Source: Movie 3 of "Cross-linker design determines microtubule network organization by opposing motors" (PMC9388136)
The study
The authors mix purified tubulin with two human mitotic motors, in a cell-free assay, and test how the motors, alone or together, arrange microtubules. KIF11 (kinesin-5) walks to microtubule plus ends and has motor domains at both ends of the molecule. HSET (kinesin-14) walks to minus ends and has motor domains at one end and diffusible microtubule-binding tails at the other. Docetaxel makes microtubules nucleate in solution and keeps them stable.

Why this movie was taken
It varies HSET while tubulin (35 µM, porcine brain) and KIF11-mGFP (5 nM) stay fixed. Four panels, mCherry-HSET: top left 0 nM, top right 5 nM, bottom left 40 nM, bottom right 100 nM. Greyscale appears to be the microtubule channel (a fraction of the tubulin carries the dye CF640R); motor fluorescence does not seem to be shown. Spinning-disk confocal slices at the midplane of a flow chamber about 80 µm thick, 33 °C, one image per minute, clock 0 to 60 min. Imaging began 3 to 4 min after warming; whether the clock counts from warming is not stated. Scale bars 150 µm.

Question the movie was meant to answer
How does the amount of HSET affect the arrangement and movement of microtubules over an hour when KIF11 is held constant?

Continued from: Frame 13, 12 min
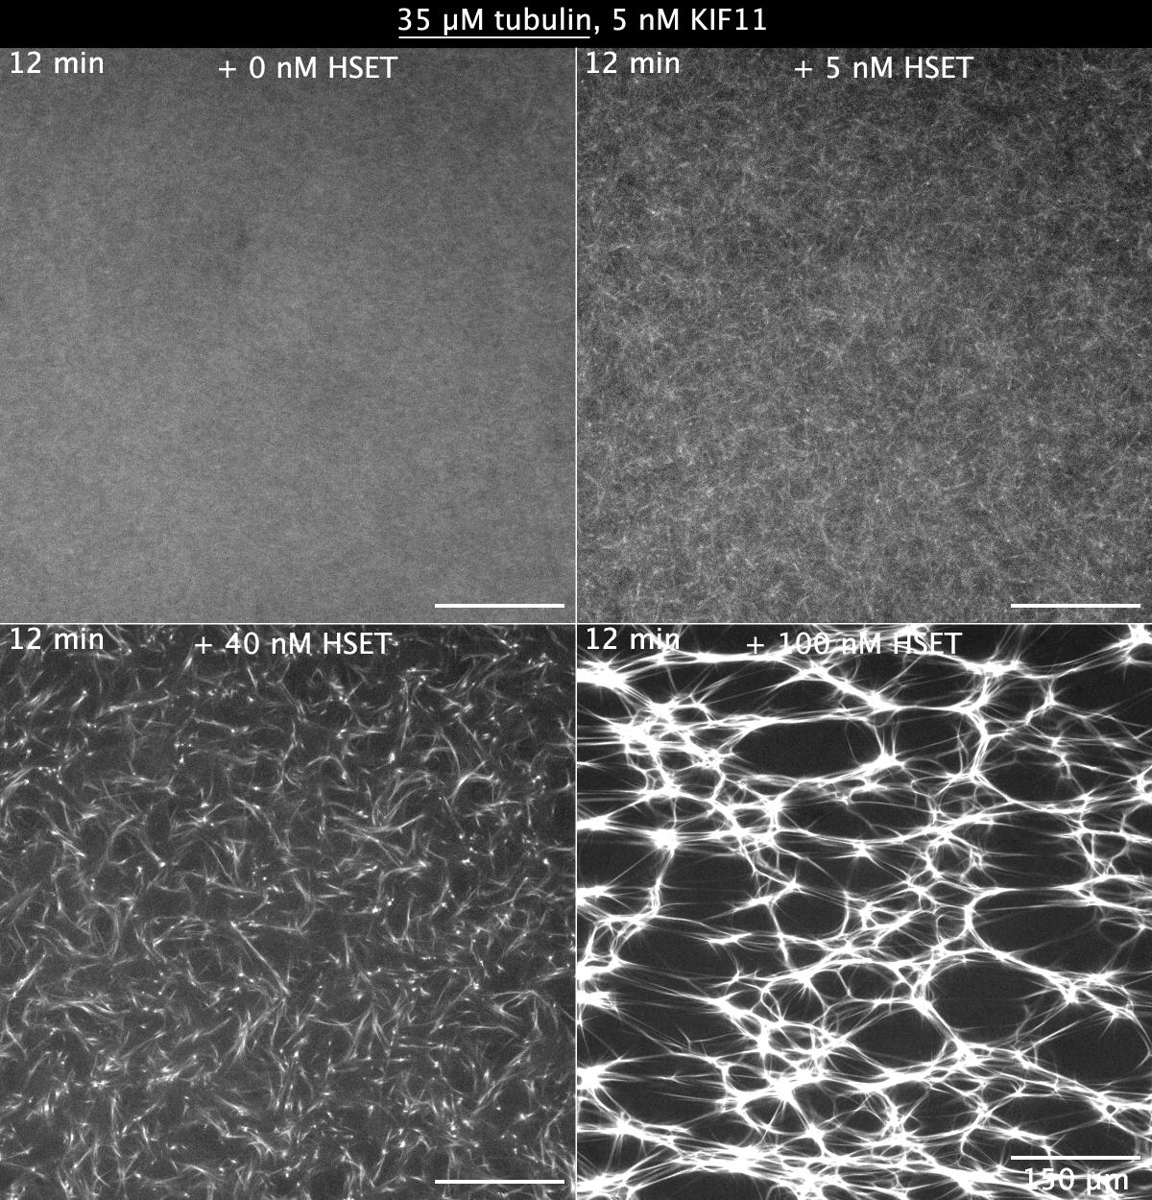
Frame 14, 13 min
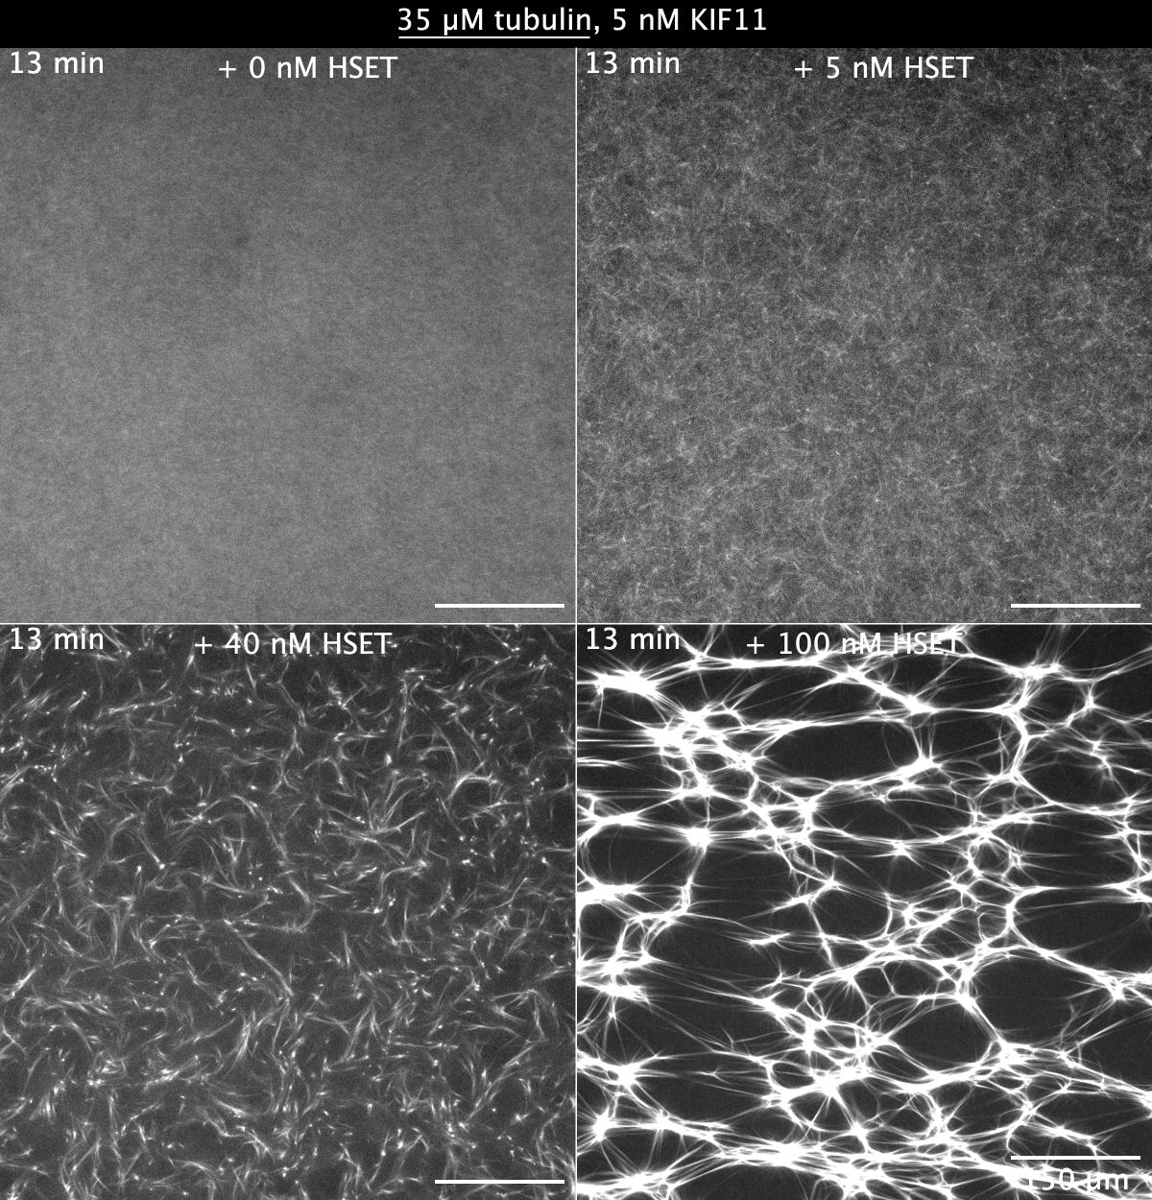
At 100 nM HSET, the network now travels faster and more nearly as one piece, because its slow trailing part has sped up. Upper trailing junctions move about 35-40 µm in this minute, up from about 30 µm, while upper leading and lower ones move roughly 45-52 µm. Stretch along the bundles therefore falls to about 2%. Resistance on the trailing side has probably weakened, or slack in its connections has been taken up, so the pull is spread more evenly. More uniform motion also makes added flow harder to exclude.

Upper and lower junctions still converge by roughly 5 µm, so narrowing continues more slowly. The exception to uniform travel is the lower trailing edge, where the gap widens by roughly 15 µm with fine strands still bridging it, so microtubules there are probably still sliding apart.

At 40 nM, bundles continue to bend and gather into fans by shifts of a few micrometres, without moving together. The two lower doses show no clear change.

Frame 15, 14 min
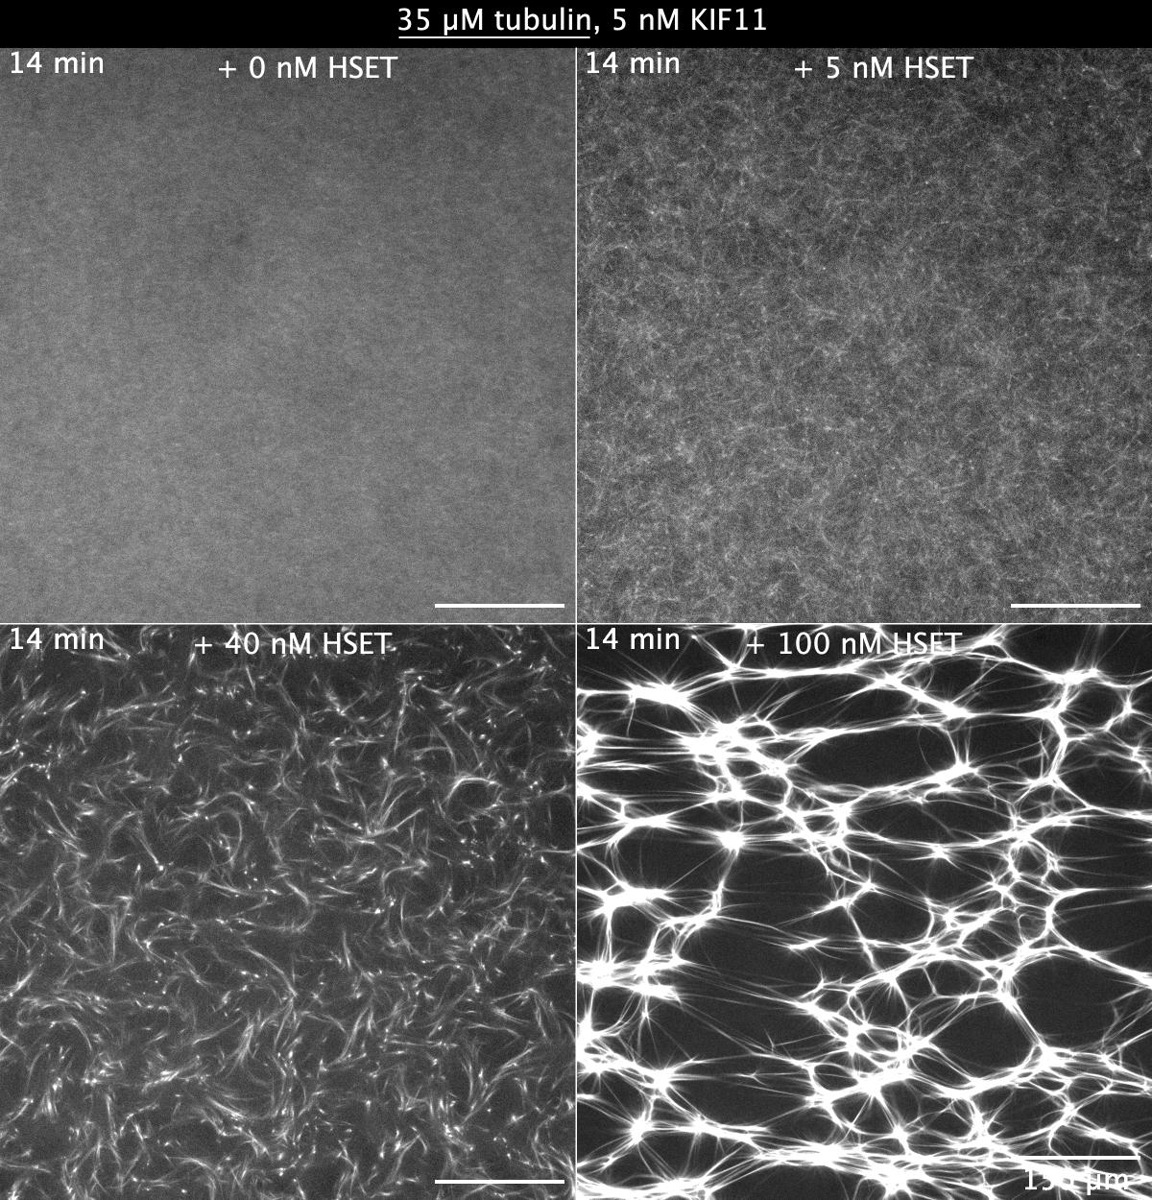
At 100 nM HSET, the network has stopped speeding up and is carried with little further deformation, except where its lower trailing side is still yielding. Most junctions move about 39-47 µm in this minute, and the large upper mesh lengthens by only 2% and keeps its neighbours. Pull and drag on this part are probably close to balance; steady, uniform travel also fits flow.

Flow alone explains the lower side less well: a central cluster moves about 50 µm while the cluster trailing it moves about 38 µm, so the gap between them widens by another 10-12 µm. Fine, straight strands still bridge it, which favours crosslinked microtubules sliding apart over a sudden break. Upper and lower junctions converge by only about 5-6 µm. Dense nodes with radiating strands follow from the trailing side; they look aster-like, but polarity remains unseen.

At 40 nM, microtubules keep rearranging locally: one fan is closing onto a bright focus and neighbouring bundles are aligning. At the lower doses they keep their arrangement.

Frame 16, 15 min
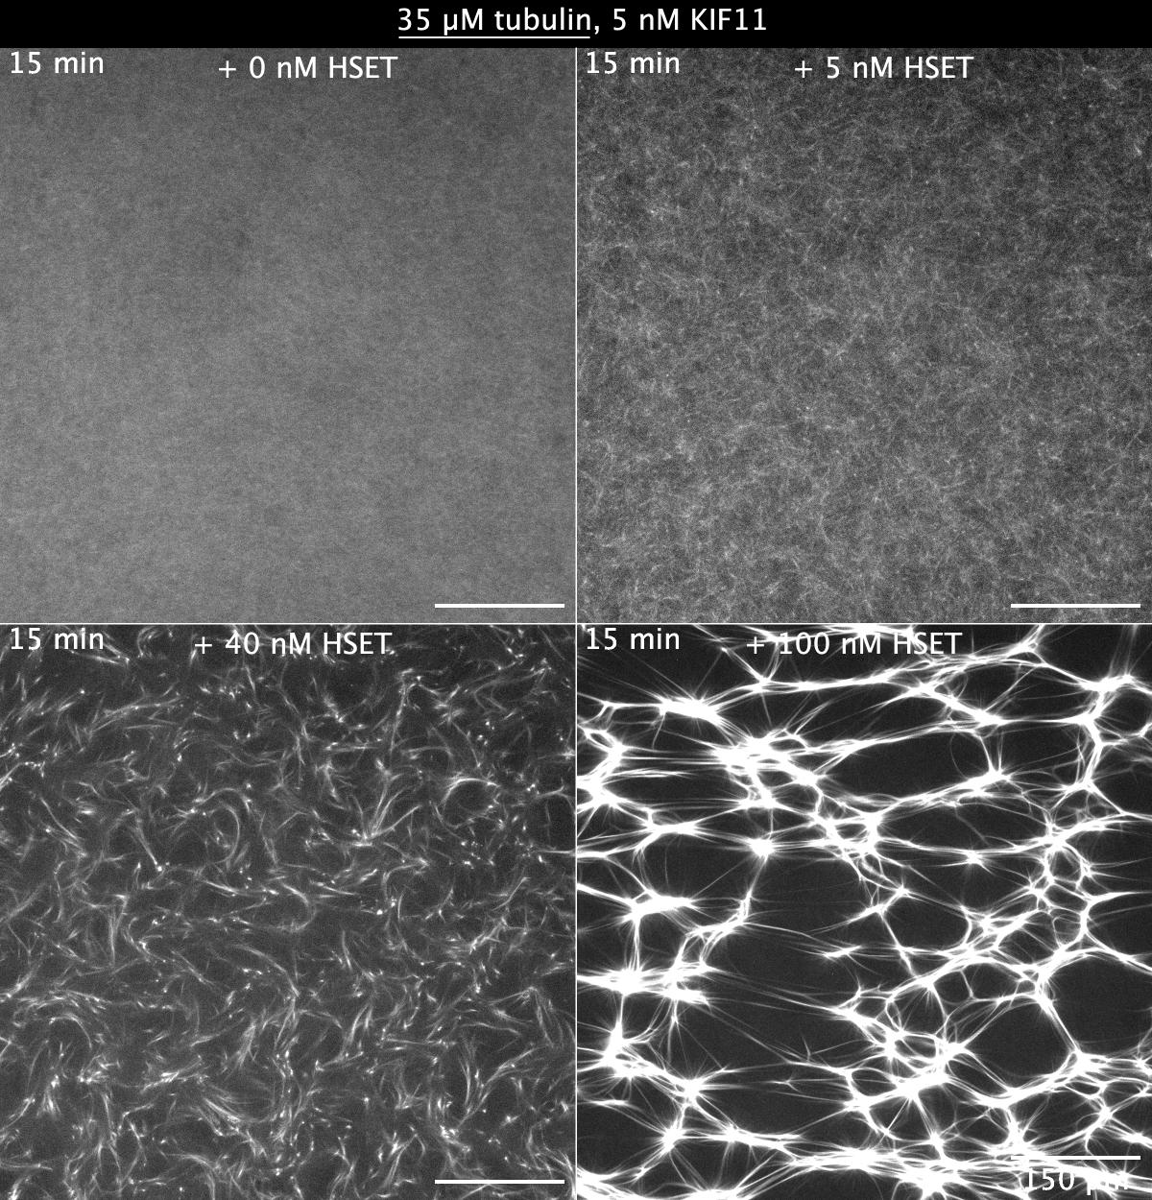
At 100 nM HSET, the network is still carried along its bundle axis but has begun to slow. Most junctions move about 33-43 µm in this minute, against roughly 39-47 µm before. The driving force is probably weakening, or resistance is building as thicker, more crosslinked bundles are drawn in. One slower minute cannot separate these, and a fading flow would look alike.

The lower trailing gap yields at almost the same rate as before: the central cluster moves roughly 43-45 µm and its trailing neighbour about 33 µm, so the gap widens by 8-11 µm, still bridged by fine strands. Microtubules there probably keep sliding apart even as transport slows.

Upper junctions shift 7-10 µm toward the middle, but most lower ones shift the same way by 5-8 µm, so narrowing is slight and the rest is shared transport. The large upper mesh keeps its width and tilts by a few degrees.

At 40 nM, bundles keep bending and aligning with their neighbours, so curved strands begin to run past several former clusters. The lower doses do not visibly change.

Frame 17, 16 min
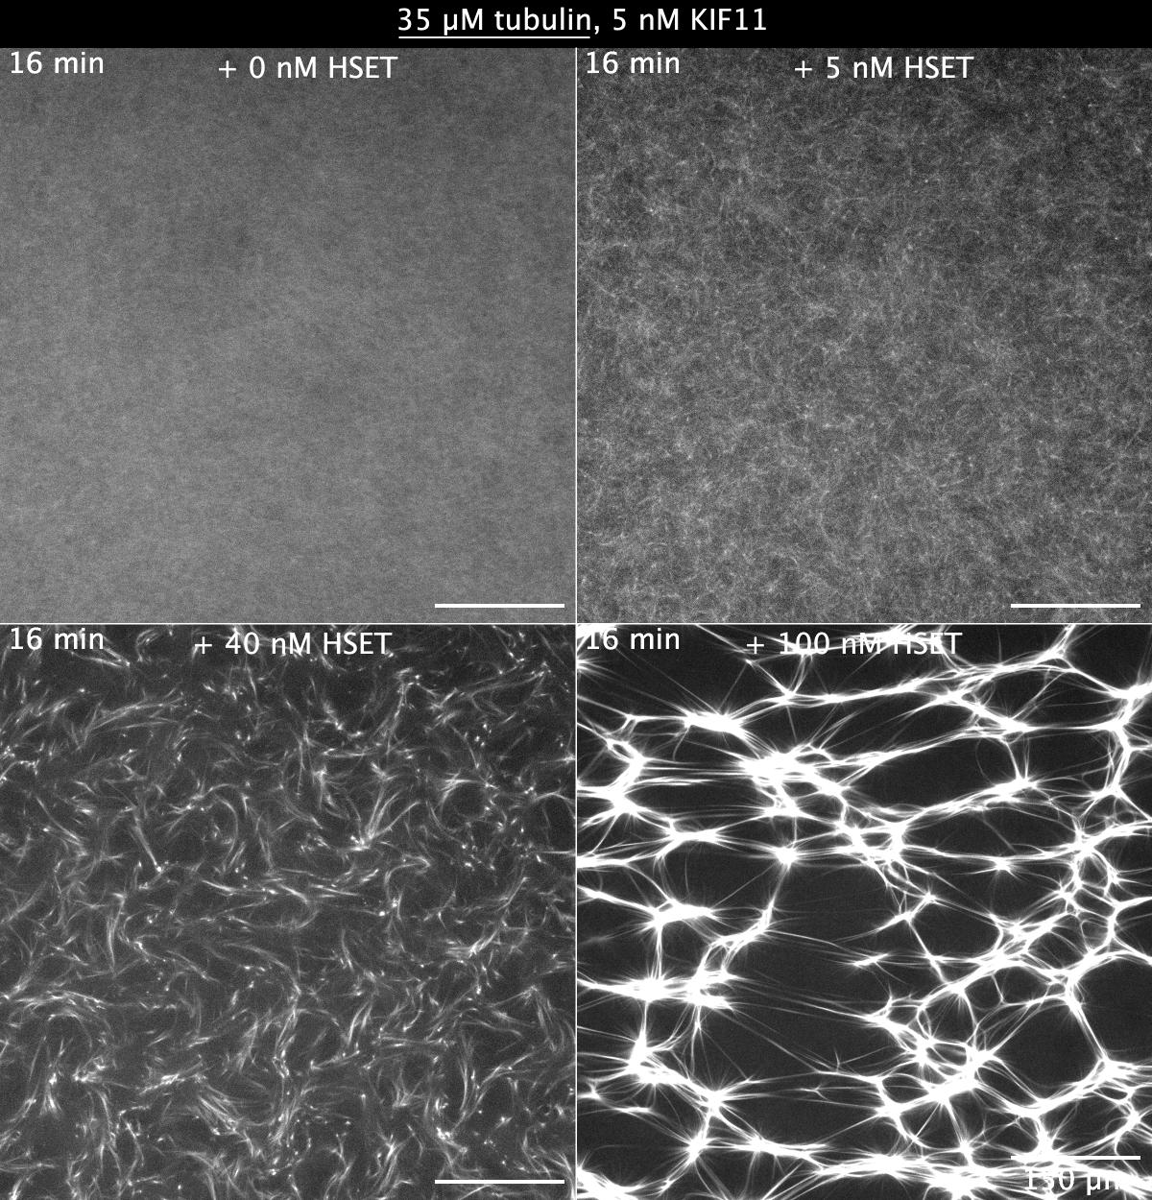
At 100 nM HSET, the network slows for a second minute, so the deceleration looks real: most junctions move about 26-35 µm along the bundle axis, against roughly 33-43 µm before. As it slows, the large upper mesh lengthens only 1-2% and keeps its width. A contracting mass outside the field running short of material to pull in, growing drag, or a dying flow would all fit.

Slippage at the lower trailing side does not slow with the transport. The central cluster moves about 36 µm and its trailing neighbour about 27 µm, so fine, straight bundles still span a gap that widens by roughly 9-11 µm, and crosslinks there hold while they probably slide.

Upper junctions still shift 8-12 µm toward the middle, and most lower ones drift the same way by about 7-9 µm. Much of the sideways motion is therefore shared transport, and true narrowing is only several micrometres.

At 40 nM, bundles keep coalescing: a curved strand is forming across the middle of the field from several neighbours, while a bright fan gathers beside it. The lower doses keep their arrangement.

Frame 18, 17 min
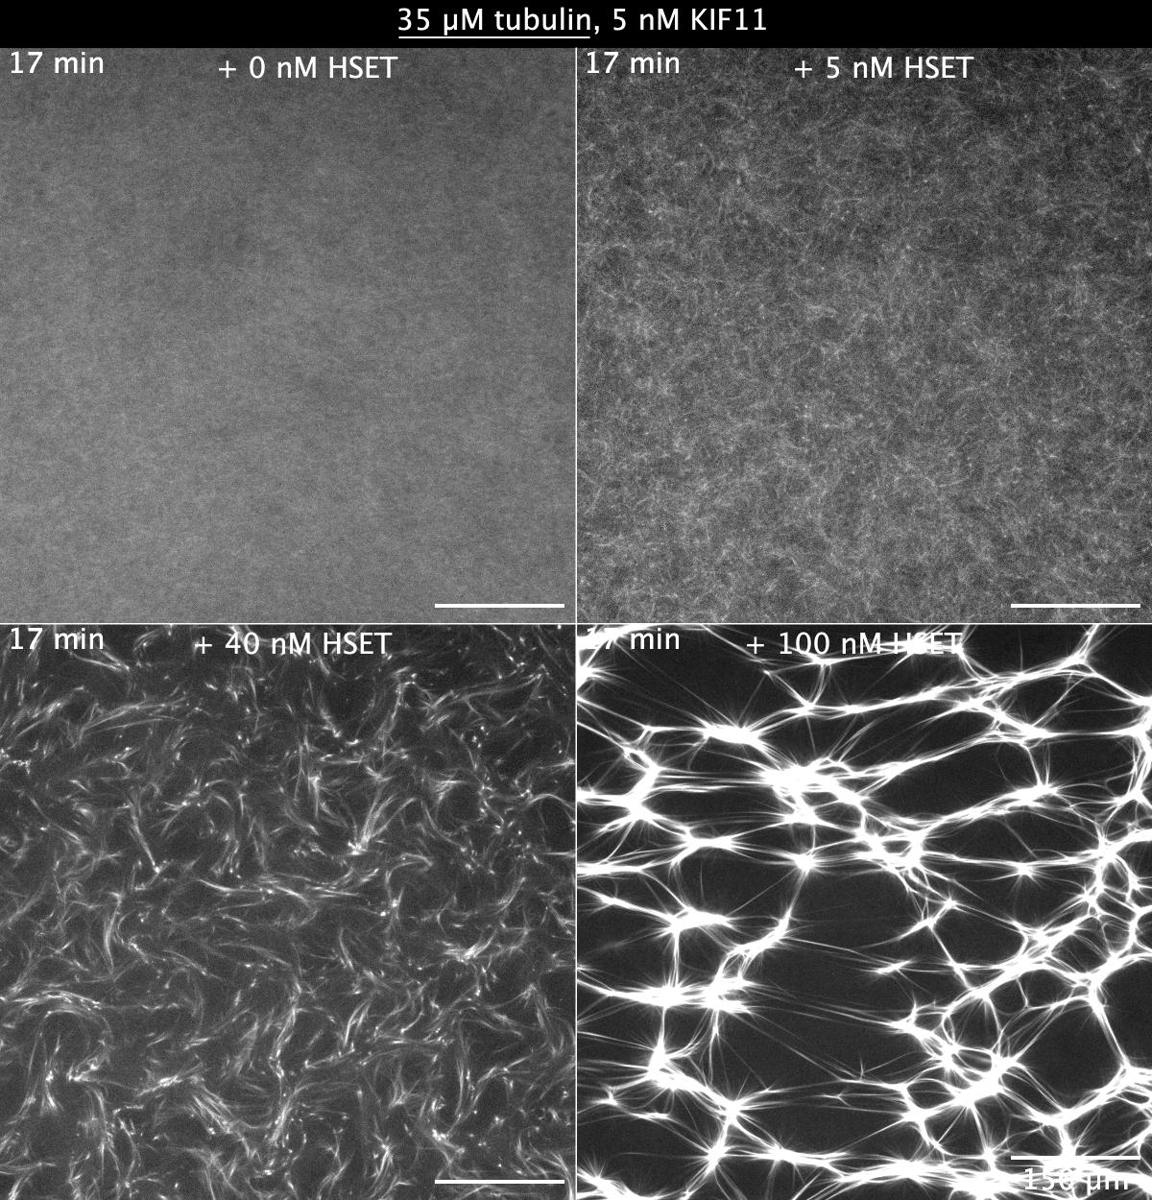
At 100 nM HSET, the network keeps losing speed: most junctions move about 19-28 µm along the bundle axis in this minute, against 26-35 µm before. Three minutes of slowing look more like gradual relaxation than a sudden break, and the main bundles stay connected. Contractile pull from outside the field may be running down, or drag and crosslinking may be rising. A decaying flow would slow in the same way.

The leading and central parts still move several micrometres further than the trailing side, so stretch has not stopped. The lower trailing gap opens by another 8-9 µm, with fine, straight bundles still spanning it, so sliding there probably continues at nearly its earlier rate.

Nearly all junctions also shift sideways together by about 3-13 µm, most on the upper trailing side. Narrowing is therefore now small and local, and the rest is shared transport.

At 40 nM, microtubules keep gathering into longer curved bundles, which slide and bend against one another by about 3-5 µm per minute. The lower doses do not visibly change.

